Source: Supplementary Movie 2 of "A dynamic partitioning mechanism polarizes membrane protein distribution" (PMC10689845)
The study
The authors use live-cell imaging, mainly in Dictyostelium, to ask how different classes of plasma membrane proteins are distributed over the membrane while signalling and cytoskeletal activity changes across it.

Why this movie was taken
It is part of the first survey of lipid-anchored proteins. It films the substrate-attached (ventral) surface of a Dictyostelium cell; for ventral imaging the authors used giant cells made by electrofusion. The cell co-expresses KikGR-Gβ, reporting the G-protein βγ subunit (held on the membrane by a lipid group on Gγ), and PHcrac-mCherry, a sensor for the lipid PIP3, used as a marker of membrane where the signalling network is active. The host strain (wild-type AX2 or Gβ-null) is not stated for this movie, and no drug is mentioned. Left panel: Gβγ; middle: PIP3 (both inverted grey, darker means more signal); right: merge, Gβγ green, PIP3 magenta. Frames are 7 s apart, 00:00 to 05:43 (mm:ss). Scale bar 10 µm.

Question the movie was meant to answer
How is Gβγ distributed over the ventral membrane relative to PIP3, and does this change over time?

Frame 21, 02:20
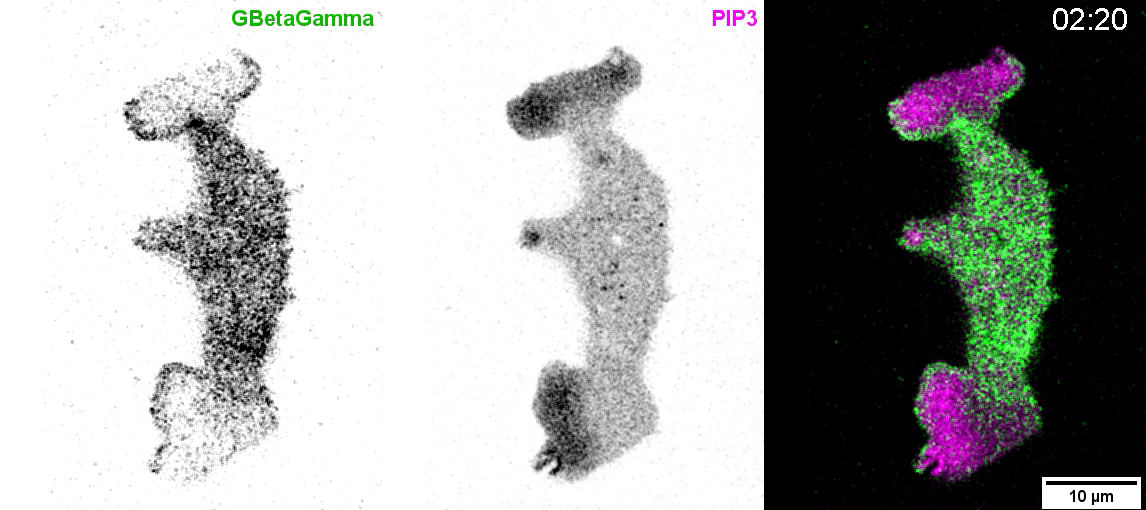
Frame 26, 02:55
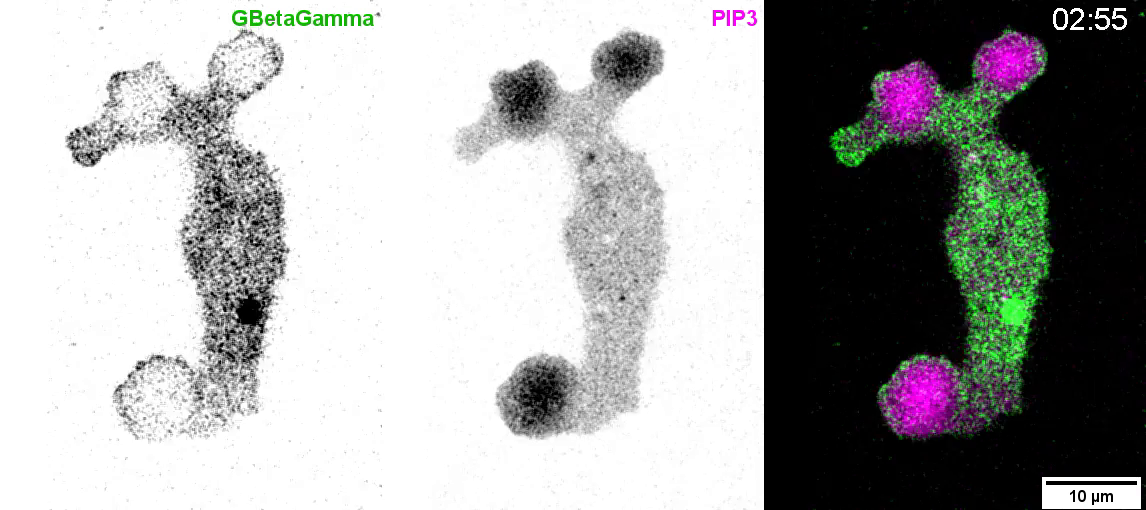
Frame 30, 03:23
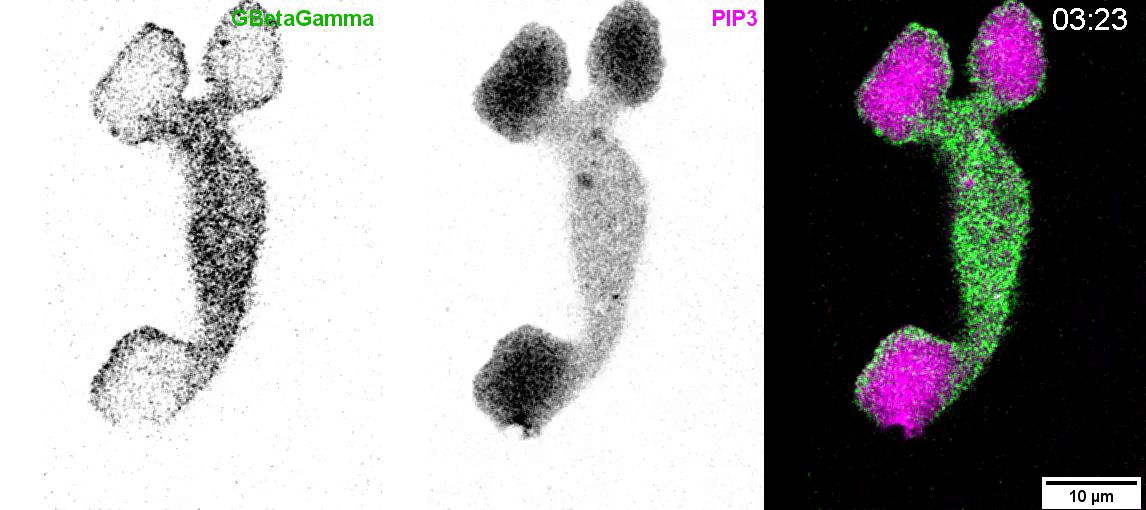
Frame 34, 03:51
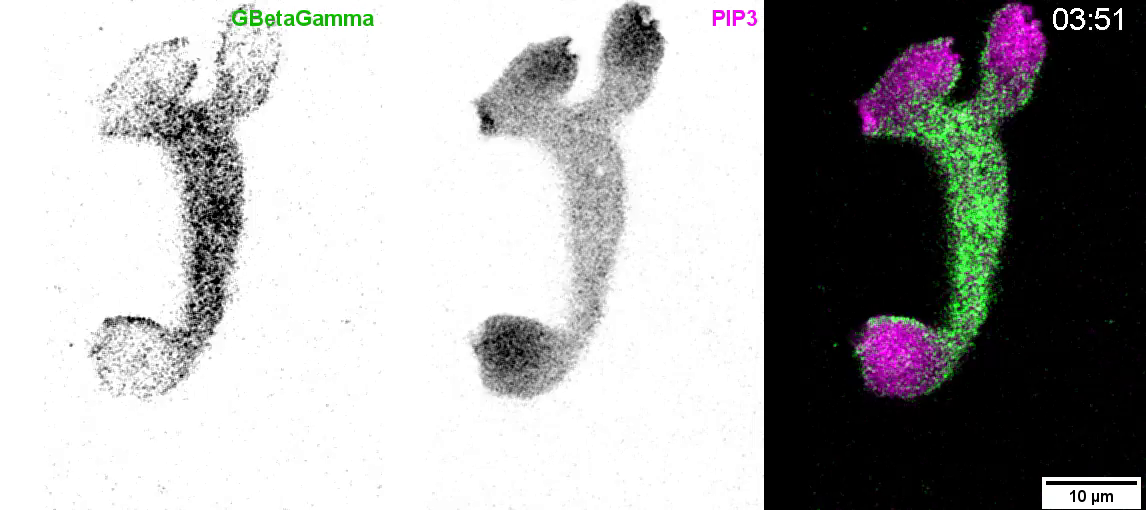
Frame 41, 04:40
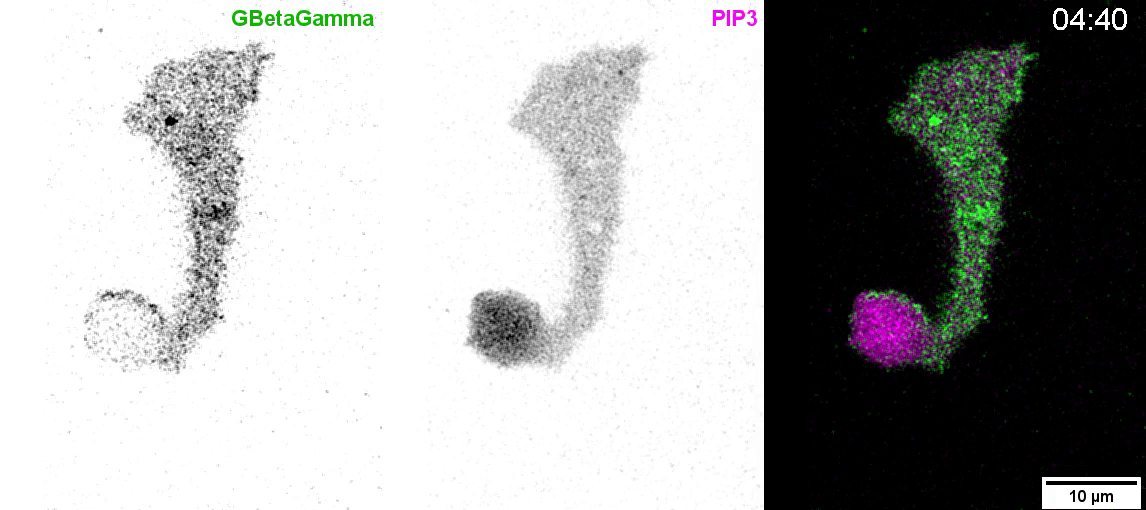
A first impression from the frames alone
A transient third membrane state, low in both PIP3 and Gβγ, follows each extinguished front. Seen: PIP3 falls to about body level in several places while Gβγ is still sparse, and Gβγ fills in only later. In the rear lobe the emptied half is low in both markers at frames 20-21. Because this repeats at separate sites, Gβγ density does not simply read current PIP3. Inference: the membrane keeps a memory of recent activation, either through a slowly decaying exclusion factor (remaining actin or anionic-lipid state) or through the time Gβγ needs to diffuse or exchange back. Wide patches with narrow necks would refill slowly by diffusion alone, so a true memory state is not shown.

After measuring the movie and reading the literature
G protein returns late to switched-off membrane fronts
In one giant amoeba, at all four places where a large active membrane patch switched off, the PIP3 signal faded first and the excluded G-protein subunit was still sparse there and came back over tens of seconds; slow sideways drift could explain this, but that was not directly tested.

What is seen: in this one giant cell, membrane that has just stopped being a front is briefly poor in both PIP3 and Gβγ. Four quenching events were large enough to measure, and in 4 of 4 Gβγ was only 0.34-0.63 of same-frame resting membrane when PIP3 was already within 7% of the body level. They include the rear lobe, bridge and side daughter named by the first reader; the frames 1-6 patch gave no measurable event. Recovery takes tens of seconds: 0.58 at two frames, 0.87 at eight. Switching on is different: at equal PIP3, rising membrane keeps far more Gβγ than falling membrane. Resting membrane beside a live front reads 0.93, so blur is not the cause.

The same measure finds 0 of 10 events for RasG and 1 of 16 for uniform cAR1, though cAR1 dips slightly (median 0.91), so contact may contribute about a tenth. Single regions in the PKBR1 and PKBR1N150 movies show late return, but their pooled statistics did not, because neighbouring cells share the mask.

What is untested is why. No movie here follows labelled Gβγ into a quenched lobe or shows Ras, actin or PI(4,5)P2. Slow lateral refilling is my first choice at 0.5: a partition-plus-diffusion model fits two of three fitted events at D 0.3-0.5 µm²/s, in the range published for PKBR1, and photoconverted Gβγ stays in the membrane. Against it, the front split fills too fast, local recovery with site-specific rates fits nearly as well, and the distance effect, though same-signed in 4 of 4 events, also appears in 9 of 16 cAR1 events. A memory state is therefore neither shown nor excluded.

Fig. 1e already contains the effect without comment. In review the authors reported no detectable lag for any back protein at 7 s per frame, from whole-cell cross-correlation of PTEN and PKBR1 cells. In this Gβγ cell that statistic barely shifts (-0.754 to -0.798), since the delay exists mainly on switching off. Supplementary passages and Supp. Fig. 2 show complementarity only. Delayed PTEN return and PTEN spreading from a border are published. What remains new is narrow: one lipid-anchored protein, one cell, a late return after switching off that the paper's complementarity statement passes over.

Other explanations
(1) A true after-state: resting-state binding sites (PI(4,5)P2, surface charge, lingering Ras or actin) return slowly. 0.25. For: local recovery fits about as well; in Movie 4 a disc stays at 89-103 while PIP3 falls 191 to 82; PTEN rises late after Ras falls. Against: pooled distance dependence, weakened by a check. RasG not lagging fits either view if RasG binds differently.
(2) Exchange with dorsal/side-wall or cytosolic Gβγ at site-specific rates. 0.15. For: fast front split, Gβγ-rich rims. Against: photoconverted Gβγ barely leaves, which does not exclude supply from side walls.
(3) Poor ventral contact or focus as main cause. 0.07. For: cAR1 also dips after fronts (median 0.91; 8 of 16 below 0.9), so contact may add roughly a tenth; body-level PHcrac does not prove contact because cytosol contributes. Against: Gβγ 0.34-0.63 in 4 of 4 and RasG 1.02, but in different cells.
(4) Display or blur artefact. Under 0.03: spill control and rise/fall difference at equal PIP3.

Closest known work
PMC6432713 (opened, passages), nearest: when Ras-GTP and PI3K2 fall, PTEN increases with a delay. Same: a back protein returns late on switching off. Differs: PTEN shuttles with cytosol; lag against Ras/PI3K.
PMC3199247 (opened, passages): PTEN membrane binding starts at the border of a PTEN-rich area and spreads; PI(4,5)P2 enrichment depends on wave direction. Same: refilling from an edge.
PMC10689845 (opened): same movie; lateral partitioning implies slow refill; states no detectable lag.
PMC6203803, PMC8855053: abstracts only.
Left as new: the late return for lipid-anchored Gβγ against PIP3, in one cell (4 of 4 events), absent for RasG.

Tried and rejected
First model run gave NaN (empty calibration bins), repaired in a check. 'No refill' rejected in 3 of 3 fitted events. Pooled age statistics for Movies 1 and 4 discarded because several cells of different brightness share the mask; they did not show the lag (post-front 0.82-0.86 against never-activated 0.66 in Movie 1; 0.87-0.91 against 0.80 in Movie 4), although the Movie 4 correlation was deepest at +2 frames. cAR1 also had its weak deepest value at +2 to +3 (-0.27), so that statistic is not specific. Movie 1 centre box uninformative. My earlier statement that distance dependence rules out a timer is withdrawn: the cAR1 control shows it too.

